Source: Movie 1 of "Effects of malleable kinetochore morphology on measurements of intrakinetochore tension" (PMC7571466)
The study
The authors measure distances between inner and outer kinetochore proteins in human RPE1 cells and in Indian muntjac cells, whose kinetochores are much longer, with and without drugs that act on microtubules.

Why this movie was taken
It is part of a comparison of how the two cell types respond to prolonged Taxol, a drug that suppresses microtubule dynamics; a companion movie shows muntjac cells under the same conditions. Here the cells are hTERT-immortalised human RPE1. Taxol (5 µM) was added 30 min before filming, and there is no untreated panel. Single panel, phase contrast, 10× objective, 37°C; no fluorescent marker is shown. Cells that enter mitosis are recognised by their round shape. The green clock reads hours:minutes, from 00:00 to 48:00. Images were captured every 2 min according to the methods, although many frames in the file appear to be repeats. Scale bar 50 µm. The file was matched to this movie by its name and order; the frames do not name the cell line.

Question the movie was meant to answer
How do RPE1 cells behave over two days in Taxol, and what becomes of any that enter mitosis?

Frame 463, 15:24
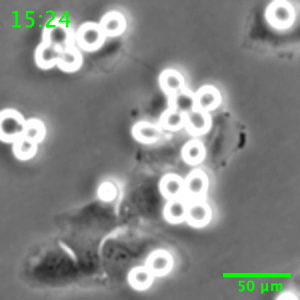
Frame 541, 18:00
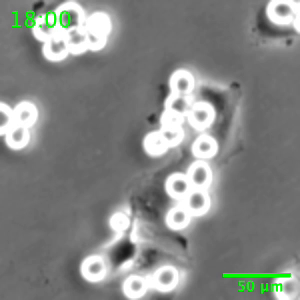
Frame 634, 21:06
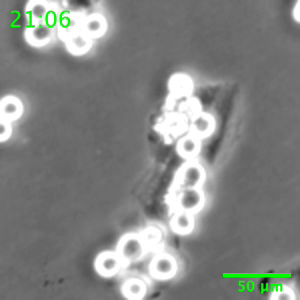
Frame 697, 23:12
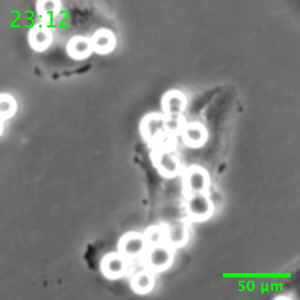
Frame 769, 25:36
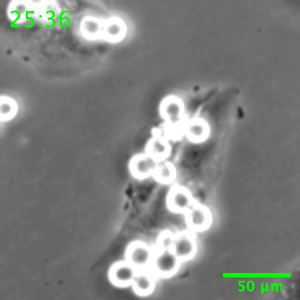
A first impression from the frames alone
Cells that leave arrest beside free substrate respread, while those leaving inside a crowd condense and burst. Seen: both clear respreading exits pushed a ruffling lamella into open substrate within about 10 minutes of blebbing. Most cells that blebbed among other spheres above flat cells became small, bright and angular, and some later swelled dark. Inference: access to matrix just after mitotic exit may help decide survival, with crowded cells unable to rebuild integrin adhesions in time. The fate choice would then be partly spatial as well as set by the race between cyclin B decay and death signalling. Caveats: only two respreading cells, and slippage inside a crowd is hard to see.

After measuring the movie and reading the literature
Free space does not predict escape from Taxol
Two Taxol-arrested RPE1 cells clearly flattened out again after blebbing, but three of five cells that shrank instead had similar open surface beside them, so this movie does not show that free space decides which cells recover.

The tests this idea really needs, markers for mitotic exit and death in many cells, cannot be run on an unlabelled movie. The one that can, comparing open border with outcome, did not support it.

Cells held in mitosis by Taxol either die or slip back to interphase and spread. The first reader saw two spheres spread beside open substrate and crowded ones shrink, and proposed that room to spread helps decide the outcome.

The spreading is real in 2 of 2 named cells. At 14:30 a sphere at the right border blebs, six minutes later it has a ruffling lamella, and by 15:06 a broad sheet; dark area beside it rises from zero to 260 pixels. A left-edge sphere does the same at 37:30-37:54, more slowly. The first had been round for about eight hours, one exception to the paper's summary of more than 20 h of arrest and death.

The contrast fails. I measured the bare fraction of a circle around each cell just before blebbing. The respreaders had 0.26 and 0.47. Two condensing cells had none, as predicted, but 3 of 5 had 0.27, 0.33 and 0.41. Over nine threshold and radius settings the ranking leaned towards the first reader's idea every time, with one-sided p between 0.19 and 0.34. Two against five cells cannot settle it, and image edges cut three of the circles. The lower-right cell is the clearest counterexample: it blebbed at the free edge at 28:24, formed a bright point over bare substrate, became a dark ball there and collapsed without spreading a broad lamella.

The endpoints are also unsure. The 42:42 cell, called condensed, later stretches into a long spindle. Two spheres vanish inside the crowd without a bright remnant, one followed by fresh ruffling; these may be hidden exits, though a merger is possible. Five blebbing cells could not be scored.

In the muntjac movie a sphere touching others spreads at 24:00, while one solitary sphere stays round from 21:42 to at least 46:54 and others on open substrate become granular and burst. That is weak evidence: another species, mitotic exit not shown, and the solitary sphere drifted in and may be dead.

Slippage versus death is established, slippage is reported in RPE cells, and adhesion signalling already known to alter arrest fate. Figure S1C could not be opened. What is left is an untested, possibly weak, effect of position, blurred by the fact that lamellae are visible only where nothing lies over them.

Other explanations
(a) Matrix access at exit helps decide survival: about 7%. For: both respreaders had some open border; lean in 9 of 9 settings, none significant. Against: 3 of 5 condensing cells; muntjac spheres on open substrate, though another species, exit not shown, and the solitary one drifted into place at 20:30-21:42 and may be loose or already dead.
The next three are not exclusive of the best explanation. (b) Condensing cells died in mitosis and never exited, so the groups are not comparable: about 50%. For: blebbing then shrinkage with no lamella (26:54-28:48). Against: pointed and spindle-shaped later forms. (c) Time in arrest or drug is the main sorter: about 20%. For: the 14:30 cell was round about 8 h (traced to at least 06:48), condensing events come at 26:54-42:42. Against: the left-edge cell respread at 37:54, and a sphere was at that position from about 22 h to 35 h (identity at the edge uncertain). Arrest durations of condensing cells were not measured. (d) Halos of stacked spheres hide lamellae: very likely contributes. (e) Splice or repeated frames: not seen; no identical neighbours among the 481 kept frames, and lamella growth continues over several frames.

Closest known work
Nearest: PMC12832742 (opened, passages). HeLa cells arrested by a kinesin-5 inhibitor: active Rap1, which flattens them and raises adhesion, prolonged arrest and raised the fraction slipping to interphase before death; FAK inhibition with the arresting drug raised death, but did not change the fate of active-Rap1 cells. Same: adhesion state linked to arrest fate. Differs: manipulated adhesion during arrest, other cells and drug, no natural position beside free substrate. Left as new would be only the positional effect, which this movie does not support.
PMC2834648 (opened): RPE-hTERT with disorazole, vinblastine or Taxol give fragmented nuclei with low annexin V, read as slippage; no spatial test.
PMC10104879 (opened): mitotic HeLa cells do not strengthen integrin-matrix adhesion or spread, and adhere more to neighbours; no fate data.
PMC4868679 (opened), PMC5008013 (opened), PMC9520339 (opened): death in mitosis versus slippage, and death after slippage.
PMC3006339 (opened; search words had no match; abstract only): independent stochastic slippage and death pathways.

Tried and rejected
Automatic ring counting inside clusters to show hidden exits: too many false rings between halos. Border fraction at 20 and 26 px: dominated by the cell's own halo, so 30-38 px used. Treating each phase-dark ball as death: doubtful, the one at 32:54 in the island flattens into textured material, and the lower-right one collapses without a clear corpse. Full arrest history of the left-edge cell: cut by the image border. Opening figure S1C: file not available.

